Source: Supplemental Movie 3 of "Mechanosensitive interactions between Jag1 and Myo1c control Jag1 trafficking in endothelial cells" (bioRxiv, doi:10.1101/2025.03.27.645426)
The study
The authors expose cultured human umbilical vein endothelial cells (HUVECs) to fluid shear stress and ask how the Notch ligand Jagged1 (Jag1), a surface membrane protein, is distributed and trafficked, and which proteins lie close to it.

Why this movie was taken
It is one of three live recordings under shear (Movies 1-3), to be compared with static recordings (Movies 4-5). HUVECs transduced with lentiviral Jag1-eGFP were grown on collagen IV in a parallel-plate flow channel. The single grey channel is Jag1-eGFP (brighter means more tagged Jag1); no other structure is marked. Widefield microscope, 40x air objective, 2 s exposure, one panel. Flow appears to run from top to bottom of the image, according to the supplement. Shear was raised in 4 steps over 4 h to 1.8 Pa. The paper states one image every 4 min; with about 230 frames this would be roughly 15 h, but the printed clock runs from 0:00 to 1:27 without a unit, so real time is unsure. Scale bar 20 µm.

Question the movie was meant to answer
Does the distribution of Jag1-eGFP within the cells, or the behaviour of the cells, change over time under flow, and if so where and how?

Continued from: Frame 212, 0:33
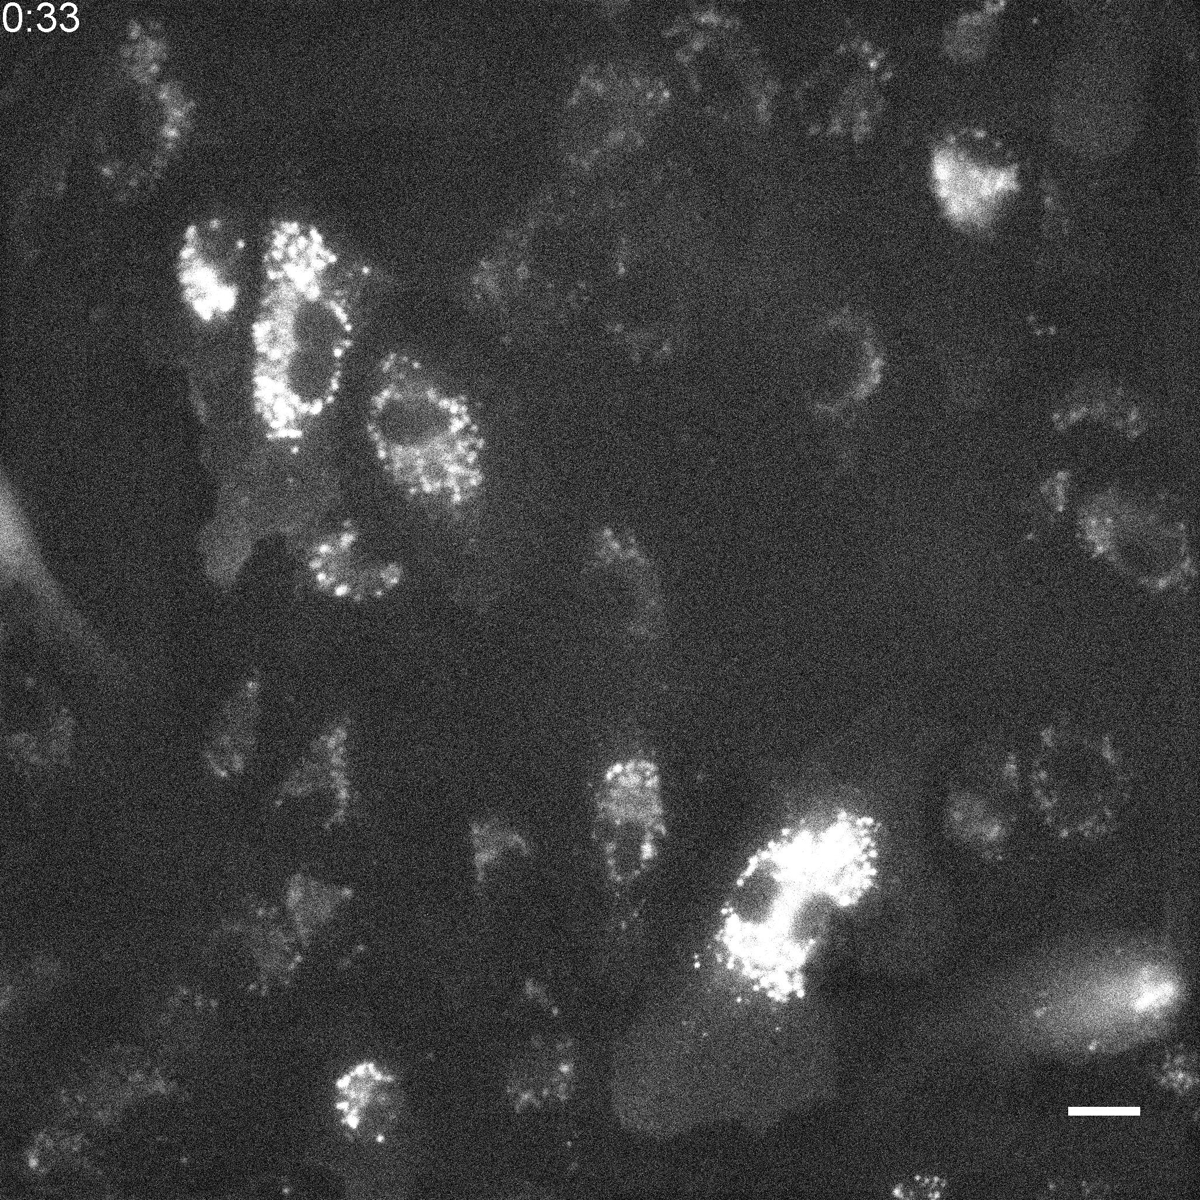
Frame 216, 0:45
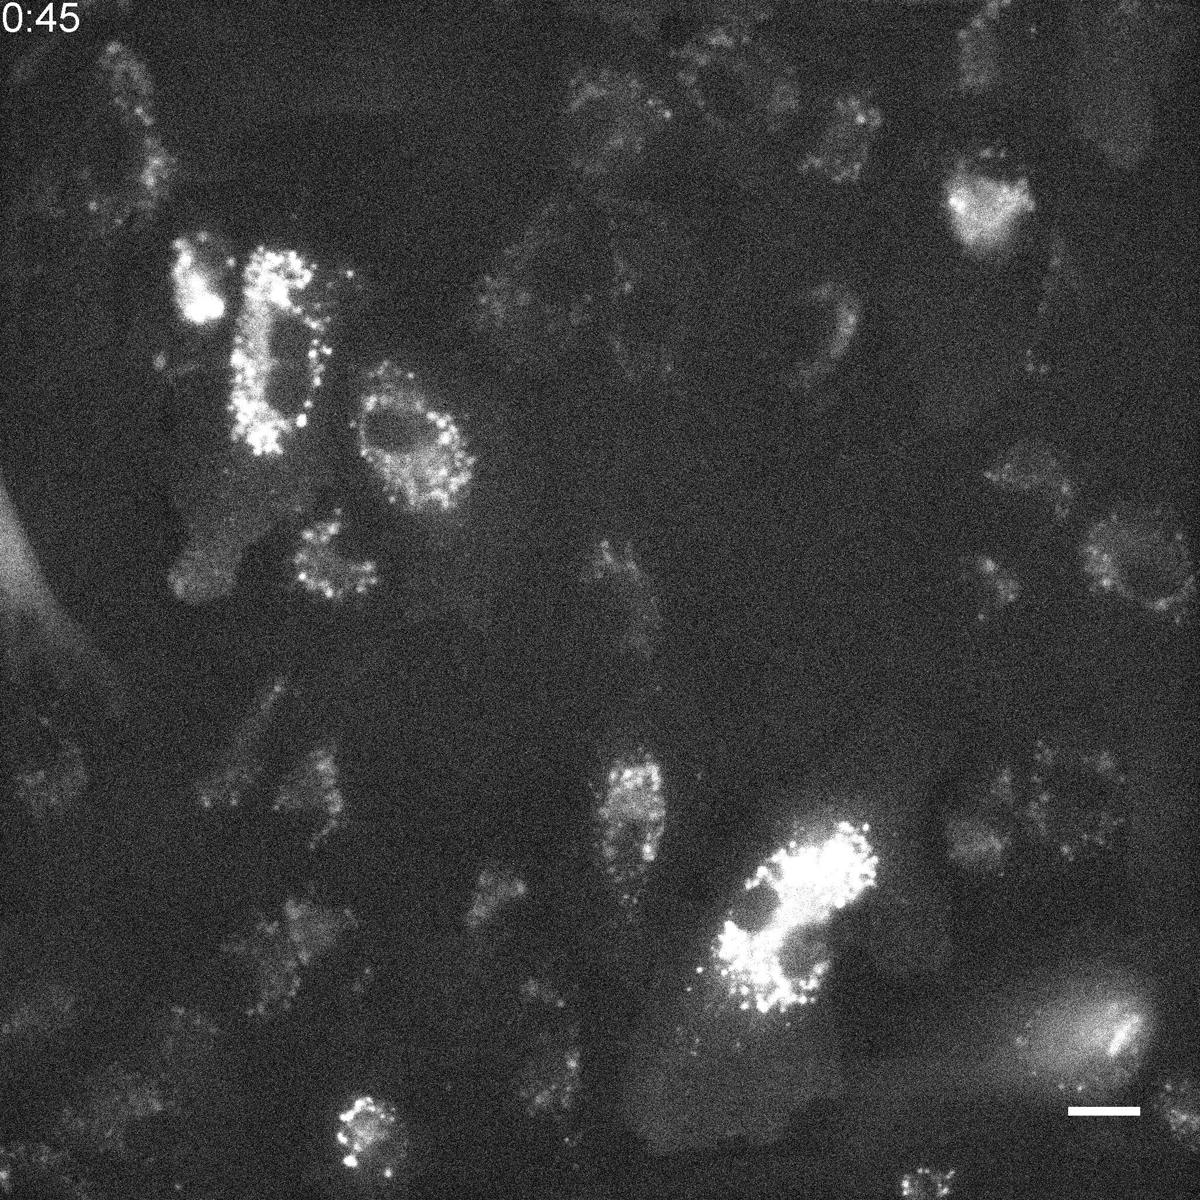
The brightest top endothelial cell steers around its neighbour while its body catches up. Its lobe shifts about 7 µm across the flow but only about 4 µm downstream, while its vesicle mass moves about 5-7 µm in each direction. The lobe sharpens by 0:36, dims, then becomes ragged and slightly Jag1-bright again by 0:42 before rounding up, so ruffling or folding explains the changing signal better than a stable cap.

The central cell gains about 5 µm at its flattening, dimmer front. Its lower nucleus moves about 9 µm downstream and the other about 3 µm, so the pair spreads along the flow, perhaps because cytoskeletal forces act on each nucleus separately. Jag1 stays densely perinuclear, with a few fine puncta ahead.

Two dim vesicle pools at right travel about 25-30 µm obliquely downstream, and a slender left cell stretches a thin tail as its body advances. The upstream-moving pool compacts into an arc and still moves upstream, about 7 µm, so the flow bias remains incomplete.

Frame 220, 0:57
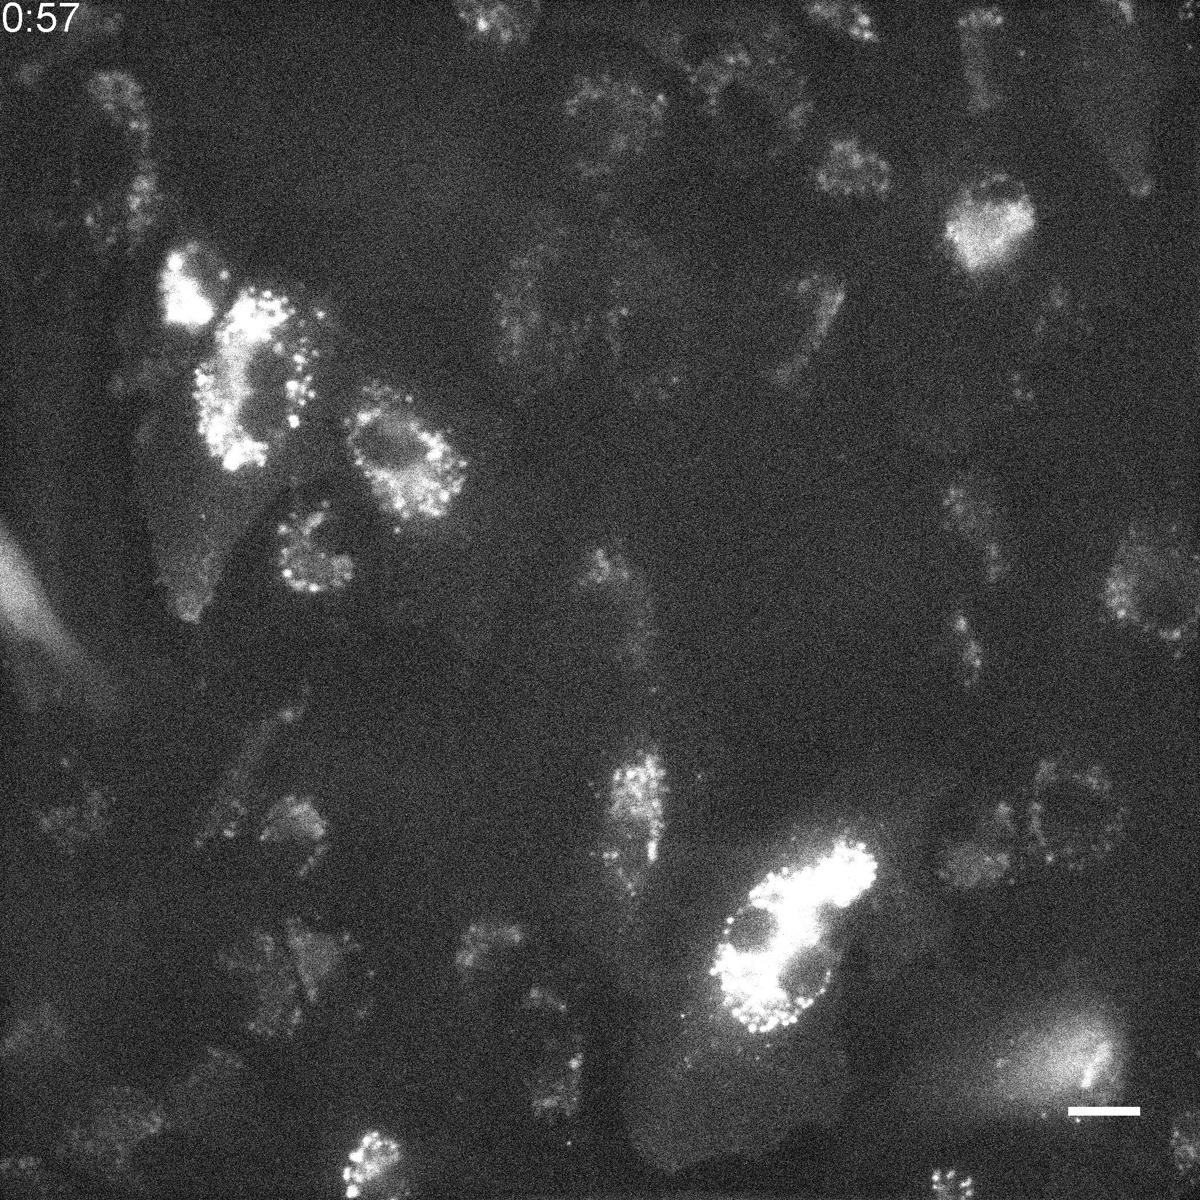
The brightest top endothelial cell alternates side-spreading with focused protrusion as it travels downstream. Its lobe narrows by 0:48, a broad sheet then opens on the flank away from its neighbour, and by 0:57 the sheet tapers to a point. The tip gains about 6 µm, mostly after 0:54. The upstream edge of its vesicle mass gains about 11 µm but the downstream edge only about 4 µm, so the contents shorten, probably by rear contraction. Jag1 is faint across the open sheet and brighter at the point. A dim upper-right cell likewise acquires a Jag1-bright tip as its blunt downstream end sharpens, again favouring folded or thicker membrane, although local delivery remains possible.

A small bright cell just upstream of the top cell gathers its separate vesicles into one smooth, intense mass beside its nucleus as the two cells close up. Vesicle clustering, a thicker cell under crowding, or a cell beginning to round could each do this.

The central cell moves as a unit: front, nuclei and vesicle mass each advance about 4-5 µm, without a strong Jag1 cap.

Two dim vesicle pools at right travel about 20 µm obliquely downstream. The upstream-going cell stalls and its vesicle arc straightens into a thin bar.

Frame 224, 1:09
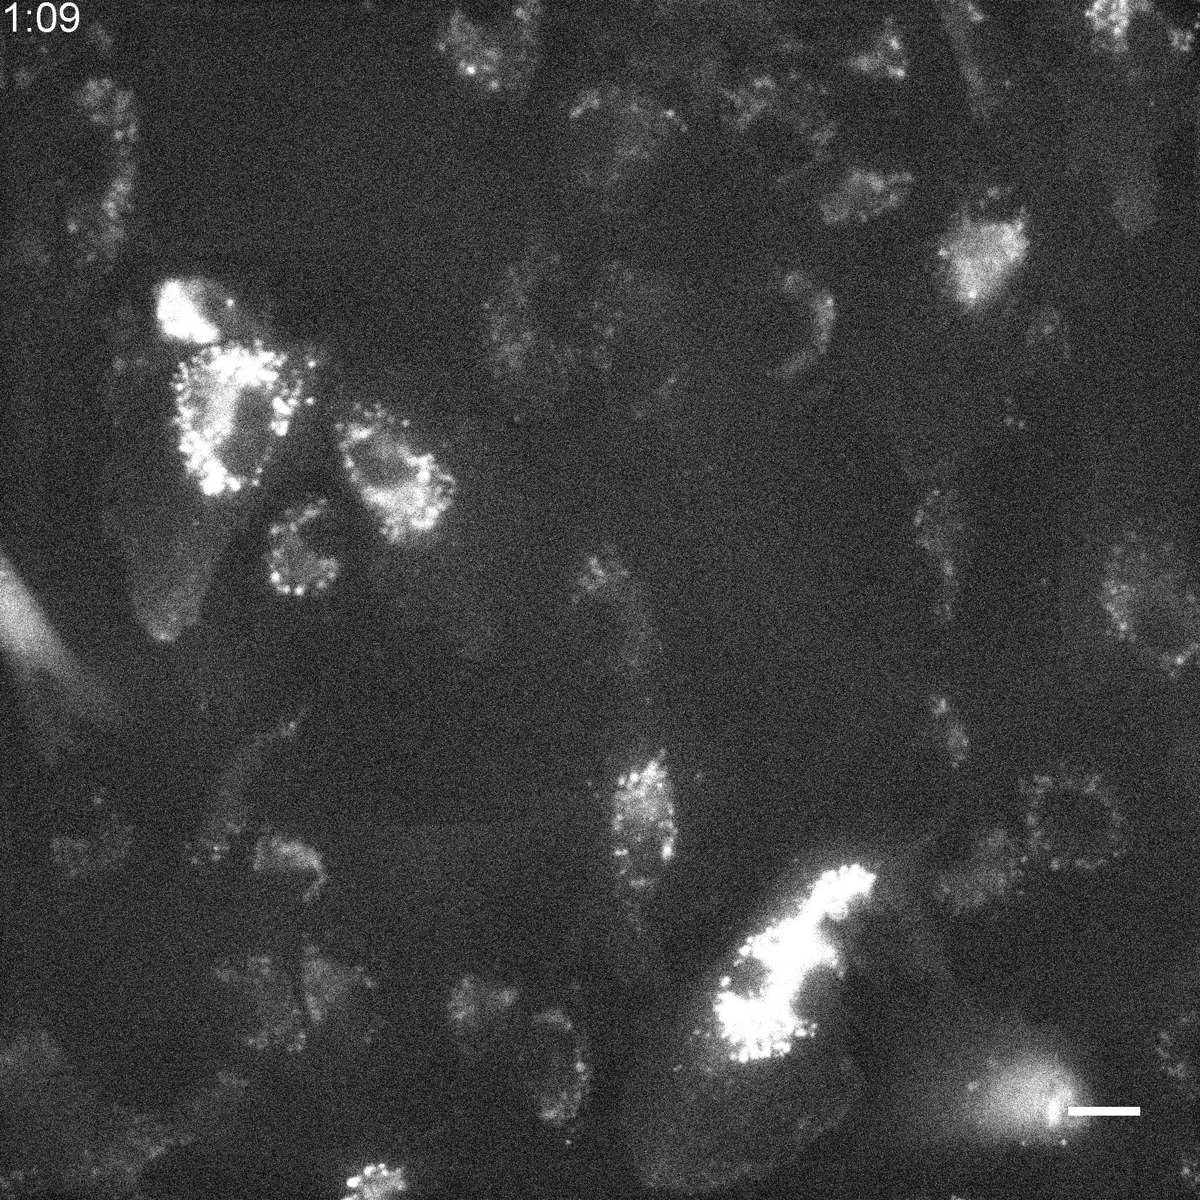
The brightest top endothelial cell is drawing in its rear faster than it protrudes. The upstream edge of its Jag1 vesicle mass advances about 15 µm, against about 7 µm at the downstream edge and 5 µm at the tip, so the pool compacts into a ring around the nuclear region, probably through rear actomyosin contraction. Its pointed tip rounds off and veers away from its neighbour. The upper-right cell's tip gains about 11 µm, blunts and loses its Jag1 accent, again arguing against a stable cap.

The central cell's lagging nucleus moves steadily about 14 µm downstream while the other gains only about 4 µm and slides sideways, leaving them nearly side by side. Its front gains about 5 µm, and its rear vesicles narrow into a tail with a faint strand, perhaps a retraction fibre. Vesicles thin along one nucleus's outer side, so the pool regroups locally.

A dim pool at right travels about 23 µm downstream, whereas the stalled bar curves back into an arc without resuming upstream movement.

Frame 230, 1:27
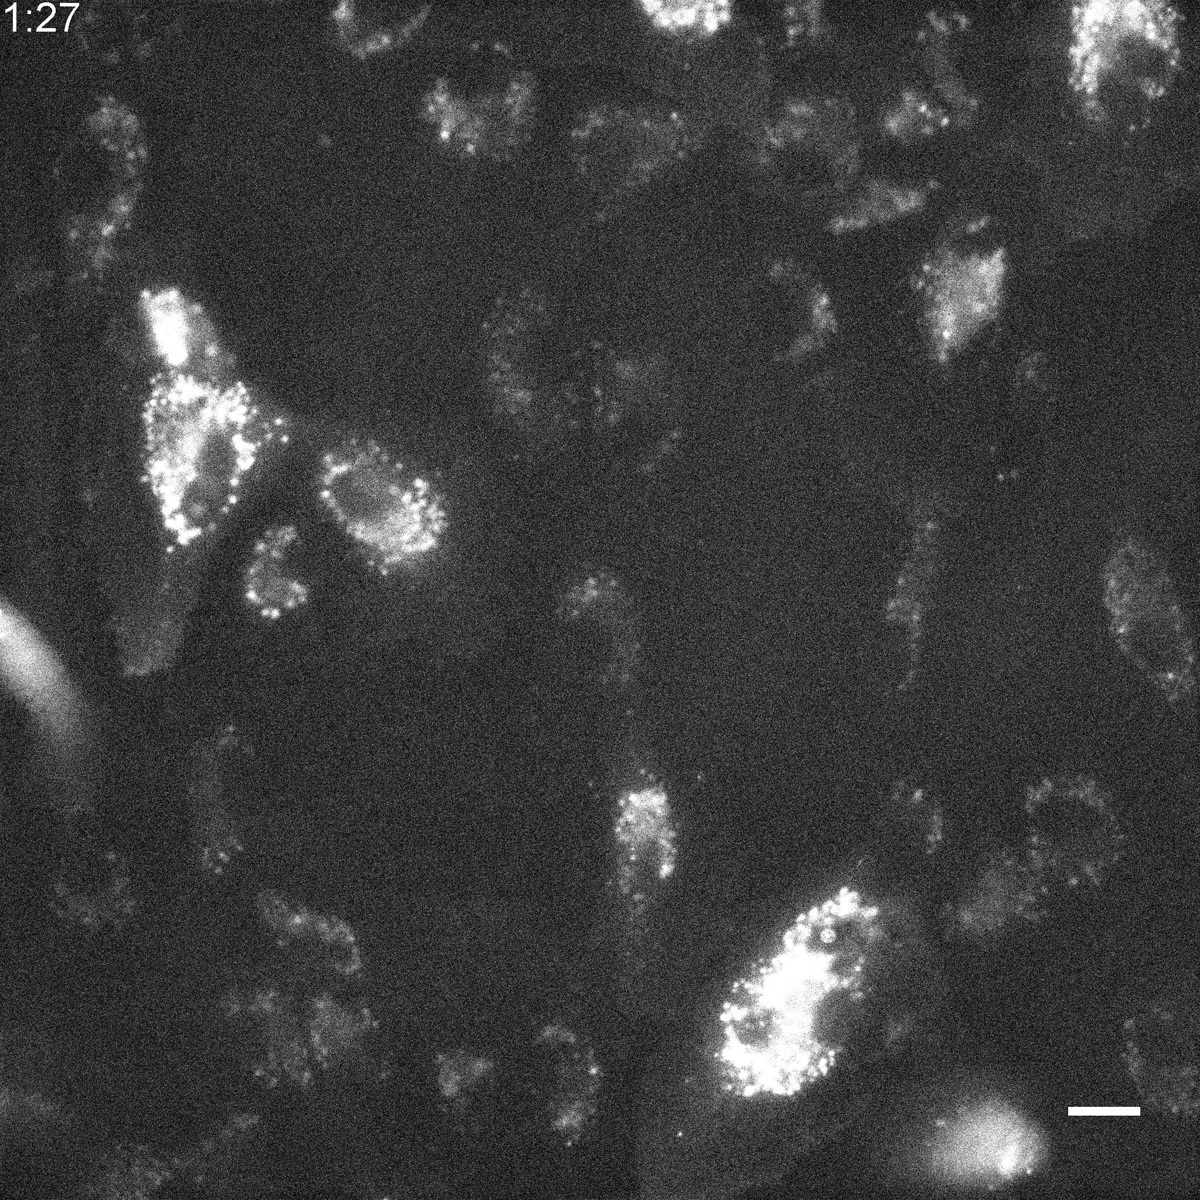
The brightest top endothelial cell repeats its two-stroke migration: protrusion leads, then the contents follow. Its tip gains about 8 µm downstream by 1:15, squares off and nearly stalls, while the leading edge of its Jag1 vesicle mass advances steadily by about 13-15 µm and the trailing edge by about 8 µm. The pool therefore lengthens along the flow. The blunt front still lacks a lasting Jag1 cap.

The central cell keeps moving downstream, its vesicle mass leading by about 9 µm. Its narrow vesicle tail widens and opens around a dark gap dotted with puncta, perhaps as the rear relaxes or the nucleus shifts. Its front leaves view, so its balance of extension and catch-up can no longer be judged.

One dim pool travels about 23 µm downstream while a ring beside it barely moves, again arguing against stage drift.

At the close, most cells are moving downstream while Jag1 remains largely perinuclear and regroups with each cell's changing shape. No migrating bright cell now carries a strong downstream Jag1 accent like the one the central cell held for hours before it set off. This movie alone cannot show that flow causes either behaviour.

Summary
These endothelial cells moved and reshaped continually under shear, while most detectable Jag1-eGFP stayed in perinuclear vesicles, probably Golgi, endosomes and lysosomes. From other work, ligand endocytosis by the sending cell helps activate Notch in its neighbour [PMC11887331]; Notch signalling is not visible here. Cells began without shared alignment, but downstream movement outnumbered upstream about four to one already in the first clock hour and was strongest late. Some cells crossed or opposed the flow throughout.

The binucleate central cell first advanced, then loaded Jag1 into its downstream half from about 2:20. Its body shifted upstream, its tail shortened into a Jag1 bulb at 4:36 and re-spread, and it held a flow-elongated shape with a pulsing Jag1-bright downstream end until about 8:05. It then migrated downstream and the end dimmed. From 8:54 it and the brightest top cell alternated front extension with catch-up of nuclei and vesicles. One cell clearly divided at about 7:06–8:00.

The clock restarts after 9:57, so the last frame is probably 11:27 at 3 min per frame; the paper's stated 4 min would make it about 15 h.

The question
Yes, though unevenly between cells. Migration is biased downstream. Jag1 changes most in the central cell: its downstream end stayed brighter than its upstream sheet from about 2:20 to 8:05, first while the front was still broad and later at nearly constant width, so folding or narrowing cannot be the whole explanation. Fine puncta drifted inward from that end. Migration followed as the accumulation dispersed, but the cell had also advanced before it formed, so this order does not prove cause. In the slender cells and the top cell, bright tips came and went with front shape, and vesicle pools took no side common to all cells.

The study's other recordings support a flow effect: in two further shear movies, downstream ends gained Jag1 and cells moved mainly downstream, after an upstream start in one. One static field had an even Jag1 veil and no downstream bias; the other drifted the same way only in its first half. These are few cells. Other work reports Jag1 polarised in the flow direction in HUVECs after 24 h at about 1 Pa [PMC13440619]. Widefield imaging cannot isolate surface Jag1.

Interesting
Vesicular Jag1 rises under flow. In the central cell the perinuclear signal grows by more than half by about 5:57, despite clipping, and other bright cells also brighten. Vesicle signal also rises in the other shear movies while the focal cells are in view, but not in one static field. Uptake of surface ligand, slower degradation or continued lentiviral expression could explain it. I am fairly sure of the rise, unsure of its cause. Surface-Jag1 antibody uptake, lysosome inhibition and a volume marker, with and without flow, would separate these.

The inward drift of puncta, about 1–2 µm per frame at 5:30–8:10, suggests that the downstream end is a site of ligand internalisation. The net direction is clear; single tracks are mixed, and microtubule transport is a guess. Faster imaging with Rab markers, a dynamin inhibitor and nocodazole could test it.

Two of the brightest cells appear binucleate, yet migrate with their nuclei repositioning separately. This might reflect failed cytokinesis, fusion or larger cells carrying more reporter. I am fairly confident for the central cell, less for the top one. Nuclear and junction markers, with counts in untransduced cells, would test it.

